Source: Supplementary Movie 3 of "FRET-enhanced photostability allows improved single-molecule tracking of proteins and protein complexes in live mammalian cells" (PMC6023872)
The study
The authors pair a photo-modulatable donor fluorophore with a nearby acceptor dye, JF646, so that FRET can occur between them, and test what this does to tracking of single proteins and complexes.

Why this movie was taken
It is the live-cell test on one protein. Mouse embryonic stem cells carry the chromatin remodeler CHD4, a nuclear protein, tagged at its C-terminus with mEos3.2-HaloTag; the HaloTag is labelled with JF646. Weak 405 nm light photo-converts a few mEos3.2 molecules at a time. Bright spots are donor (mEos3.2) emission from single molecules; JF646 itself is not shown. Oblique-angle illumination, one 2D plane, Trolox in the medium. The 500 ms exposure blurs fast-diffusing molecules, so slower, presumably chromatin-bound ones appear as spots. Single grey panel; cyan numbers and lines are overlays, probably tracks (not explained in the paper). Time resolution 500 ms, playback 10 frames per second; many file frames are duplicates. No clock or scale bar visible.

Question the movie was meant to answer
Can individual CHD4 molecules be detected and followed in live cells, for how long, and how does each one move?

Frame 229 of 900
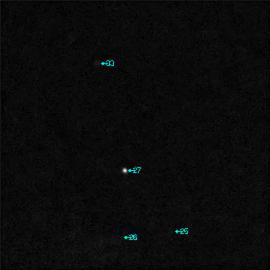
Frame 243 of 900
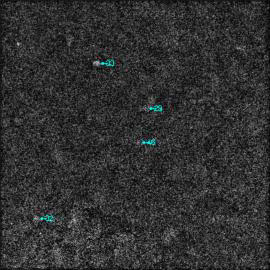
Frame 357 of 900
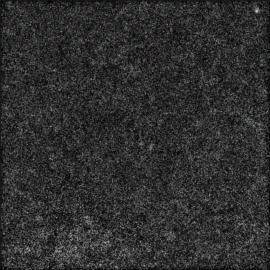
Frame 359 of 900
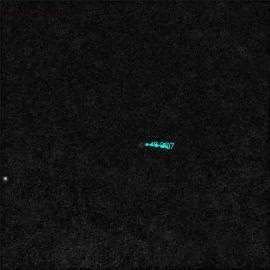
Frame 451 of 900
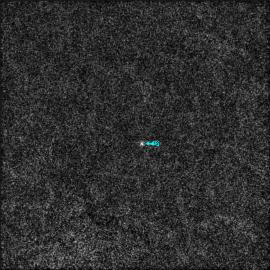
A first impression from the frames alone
CHD4 46 steps up about threefold for some 14 s, steps down, then later spikes for single exposures, all without leaving its site. Seen: 46 is near noise at frames 243 to 257, clearly brighter at 283 and 308, dim again at 334, and briefly bright at 451. During the plateau its brightness order relative to 33 reverses, so display scaling cannot explain it. Established knowledge: in a donor-only view, loss of an acceptor releases the donor from FRET and raises its emission. Inference: a reversible plateau plus short spikes could record dark states of JF646 on a single stationary protein, so the donor trace would contain acceptor photophysics. Arrival of a second copy or a change in depth would look similar.

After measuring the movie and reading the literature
A dim tagged protein brightens, then dims again
One of three long tracks that could be measured in this live-cell movie brightened about two and a half times for about 13 seconds and then dimmed; the likeliest reason, not tested here, is that its neighbouring dye briefly stopped taking energy from it, which the authors already describe for the same tag on glass.

First, what could not be tested. The proposed cause, JF646 briefly ceasing to accept energy, needs the acceptor channel, the donor lifetime or CHD4 cells without dye; none is available. The nearest control, Movie 1 (no dye) against Movie 2 (dye), both on glass, does not decide: rises of at least six exposures occur 3 times in 2,398 lit exposures without dye and 30 times in 34,247 with it. Rises of at least twenty exposures occur only with dye (5 among 80 long-lit sites), but Movie 1 would be expected to show only about 0.4.

What is seen is one event, in 1 of 3 long tracks that could be measured. The movie's contrast is rescaled in each frame, so each fitted spot height was divided by that frame's background, with the cyan overlay masked. Track 46 averages 1.3 just before, 4.3 during frames 275-327 and 2.0 after, against blank-site noise of about 0.3. If one kept frame is one exposure, it lasts about 13 s. Neighbour 33 stays near 3, so the order reversal is real and not a display effect.

Corrections: total light changes about 2.4-fold, although peak height rises threefold. Frame 451 is unremarkable; the clear spike is at 395. The fall may be gradual and the centroid shifts by up to a pixel at the steps.

Against a single two-state molecule, peak height has three levels, about 1, 4 and 2, later 1, although total light before and after agrees within a wide error. A second tagged molecule is therefore a serious rival. Pure defocus is unlikely because the spot width hardly changes; dimming within the oblique beam and donor photophysics remain possible.

I still favour acceptor loss, at about even odds: 2.4-fold needs FRET efficiency near 0.59, plausible beside the ensemble 0.49, and the same tag shows long reversible rises on glass.

The source paper has the idea. Supplementary Fig. 3 plots such donor rises on glass and presumes JF646 dark states. Figs 1 to 5 were viewed; Fig. 3, on CHD4, shows no intensity trace. What is left is one live-cell example lasting about 13 s, longer than a Trolox-quenched triplet should last (established knowledge). Opened papers on mEos3.2 blinking and later CHD4 tracking did not supply a closer case.

Verdict: a real brightness event, cause undetermined, with the suggested cause already proposed by the authors. It is useful only as a caution that donor brightness in one CHD4 track need not report CHD4.

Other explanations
1. Second tagged CHD4 photoconverted or arriving at the site, then bleaching: about 25%. For: additive levels of about 1, 4, 2, 1 are easy to build from more than one emitter; x moves 0.7-0.95 pixel at the steps. Against: similar movement within the plateau; needs spatial coincidence.
2. Depth or position in the oblique beam: about 10%. For: ramp-like fall. Against: light-conserving defocus would need sigma 1.4-1.7x larger; it is 1.61 +/- 0.04 late in the plateau, 1.57 +/- 0.04 after, 1.87 +/- 0.19 before. Dimming by leaving the beam without broadening is not excluded.
3. mEos3.2 photophysics, without the acceptor: about 13%. For: mEos3.2 blinks over seconds (PMC7536177), and Movie 1 without dye has 3 rises of 6-9 exposures at a rate like Movie 2's. Against: those are mostly blinks from near background, and none reaches 10 exposures, in few data.
4. Display scaling, codec or tracker: under 2%. Scaling is strong (background median 8-50), but 33 acts as an in-frame reference.

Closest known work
PMC6023872 (source, opened): same tag, same reversible donor rise and same proposed cause, on glass (Supplementary Fig. 3). Left as new: one live-cell CHD4 instance lasting about 13 s, mechanism untested. PMC7536177 (opened): mEos3.2 blinking over seconds without acceptor; supports a rival. PMC10643137 (opened by keyword): later CHD4/NuRD tracking, with JF549; returned passages contain no FRET brightness steps. PMC11239528 and PMC3496711 (not opened, abstracts only): triplet or dark acceptor states distort FRET in other systems.

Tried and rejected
A check: reference position for 33 was wrong and discarded (46 values stand). A check: a free-running tracker slid under the labels; traces discarded, windowed centroid fits kept. A check: traces of 22 and 32 lost their spots, not used. A check: plateau search with a 1 SD flank rule replaced by the stricter rule. Idea that reversible rises are commoner with dye: rejected at >=6 exposures (30 in 34,247 v 3 in 2,398 lit exposures); undecided at >=20. Searches on JF646 dark states found nothing in this setting.

